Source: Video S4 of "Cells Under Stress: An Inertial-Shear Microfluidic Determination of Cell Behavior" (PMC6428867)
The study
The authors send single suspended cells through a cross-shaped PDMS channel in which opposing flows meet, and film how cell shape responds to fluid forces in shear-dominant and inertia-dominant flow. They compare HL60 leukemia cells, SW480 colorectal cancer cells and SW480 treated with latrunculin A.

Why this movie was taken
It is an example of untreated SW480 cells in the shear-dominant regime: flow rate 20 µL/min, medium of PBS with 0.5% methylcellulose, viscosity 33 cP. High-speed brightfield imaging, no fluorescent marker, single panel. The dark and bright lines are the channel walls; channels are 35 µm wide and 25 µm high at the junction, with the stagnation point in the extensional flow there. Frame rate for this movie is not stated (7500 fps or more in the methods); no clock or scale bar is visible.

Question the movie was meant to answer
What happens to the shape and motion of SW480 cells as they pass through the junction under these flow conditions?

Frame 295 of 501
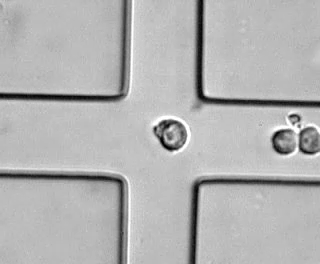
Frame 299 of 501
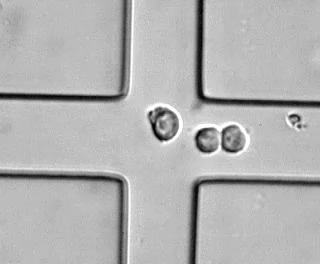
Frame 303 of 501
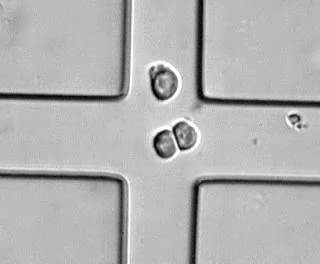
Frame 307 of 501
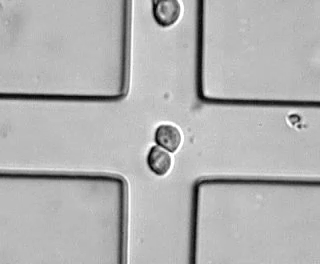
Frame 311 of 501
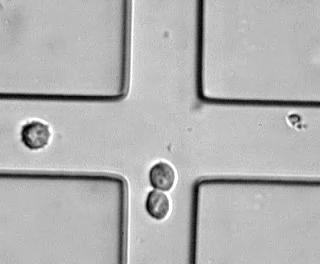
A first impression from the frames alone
A cell-cell contact partly peels under extensional flow, then holds as a narrow waist. Seen: the pair is pressed together, turns as a unit onto the outflow axis, and becomes a dumbbell. The notes measure the waist narrowing from about 8 to 5-6 µm and the centres parting from about 10 to 13 µm. Separation then stops while both cells remain visible. Each cell stretches little, so the contact takes up most of the added length. Inference: free bodies would have spread several-fold in this accelerating flow, so a load-bearing link probably exists. It behaves like an unplanned adhesion test applied at fluid-dynamic speed. Alternatives are junctions, an intercellular bridge, or slow drainage of viscous medium between unattached cells. Fading stretch in the arm also helps explain why peeling stops.

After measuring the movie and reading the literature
Joined cell pair resists a stretching flow
In one recorded event, two touching colon cancer cells squeezed and then stretched by fast flow stayed together although lone cells at the same positions moved apart, and what looked like their contact peeling was mostly the two flattened cells springing back and lengthening.

This rests on one pair. The tests that would name the cause (more untreated pairs, inert pairs, calcium or E-cadherin blocking, filming downstream) cannot be run here.

Two nearly equal SW480 cells enter together (frames 294-298), are pushed against each other as the inflow slows, turn onto the outlet axis and leave as a snowman shape. The first reader saw a contact that partly peels and then holds. The holding is supported for this pair; the peeling is largely cell shape.

The centre distance is 26.9 px in the inlet, 22.6 px when pressed and 28.7 px at the end. The outer waist goes 33-36, 40-41, 31-34 px. The pair ends close to the shape in which it arrived. The reader's statement that the cells stretch little fails: each lengthens from about 23 to about 29 px along the pair axis, enough for all 6 px gained between centres. The mask gap stays at or below 0.5 px from frame 304 to 313.

Lone cells give the local flow. Free points started at frame 306 would be 143-181 px apart by frame 313; the pair is 28.4 px apart. From frame 307 the two cells separate at 0.10-0.22 of the lone-cell rate, though at frames 305-306, still turning, the ratio is 0.55 and 0.33.

That model omits viscous interaction, so real touching pairs matter more. The latrunculin movie has two, and both part (2 of 2), separating at about 0.55-0.85 of the lone-cell rate (by hand). One opens to a 28.6 px gap within three frames; the other, whose cells arrived visibly apart, forms the same flat face and waist and then reopens to 3.8 px. Flow alone thus makes joint turning and a waist, but kept neither pair closed.

Against the reading: those pairs are drug treated, unequal and in faster flow; the main pair enters with a visible seam of about 3 px, so attachment is not seen directly; the final plateau proves nothing because stretch has faded there. I put a load-bearing link in this pair at about 80%. Junction or sister-cell bridge is untested; equal size leans towards sisters (inference).

Actin dependence cannot be claimed: one comparison pair was never attached, leaving one against one, and a small body stayed attached to a drug-treated cell.

The source text I read, supplement mmc1 and Figures 5-6 treat single cells only; mmc8 and Figures 1-4 were not opened. Nearest opened paper: PMC13197843, tumour doublets holding or parting in capillary bifurcations. This is a modest new case.

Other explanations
1. Unattached cells held only by slow drainage of the viscous film. For: pair 2 stays close for about 3 frames and makes the same waist; the ratio at f305-306 does not exclude it early on. Against: 2 of 2 comparison pairs reopen once aligned; the main pair's gap stays at 0.5 px or less for 10 frames. Equal-sized untreated cells were never tested unattached. About 17%.
2. Progressive peeling of a junction. For: outer waist narrows from 40-41 to 31-34 px. Against: it returns to about the inlet value, and cell lengthening accounts for all the added length. Some edge peeling cannot be excluded. About 20%; compatible with a link.
3. Bridge between recently divided sisters rather than junctions. Compatible with equal sizes and a seam in the inlet; no thread is resolved. About 40% among link types; untested.
4. Fading stretch explains the plateau. Largely right for f311-313: lone-cell speed saturates beyond about 60 px from the stagnation point, so the plateau alone is no evidence of a link.
5. Halo merging hides a small gap. A gap below about 1 px could be missed; pair 2 at f215-216 shows larger gaps are visible with the same optics. About 3%.

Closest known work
Nearest: PMC13197843 (opened by passages). Breast cancer doublets cross capillary bifurcations intact or dissociate (51% of doublets), and cytochalasin D raises doublet dissociation from 9% to 58%. Same: tumour doublets holding or parting under flow, dependence on actin. Differs: confined bifurcations with wall contact. Left as new here: one contact-free, frame-by-frame record of a pair squeezed and then stretched in a cross-slot, with cell shape accounting for the length change.
PMC6481720 (opened by passages): hydrodynamic loading of one suspended doublet contact at an aperture, over minutes, for protein recruitment.
PMC8471242 (opened by passages): review of cells in elongational flow including cross-slots; returned passages contain no cell doublets.
PMC5807353: only its listing read; the keyword search in a check found nothing and may be unreliable.
PMC2172605 (E-cadherin doublet separation forces): not available; known only by its title in a reference list.

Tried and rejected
Dark-threshold waist: noisy (9-16.5 px), not used. Contact chord from touching masks (5-6 px): set by the watershed line, not a contact area. Plateau as proof of a link: rejected, the flow stops accelerating there. Joint turning and waist as proof of a link: rejected, unattached pair 2 does both. 'Contact takes up the added length': rejected by cell extents. Force in newtons: not given, because frame rate and high-rate viscosity are unknown. Keyword searches in checks: discarded as negative evidence. Bead, chelation, blocking and downstream tests: could not be run.

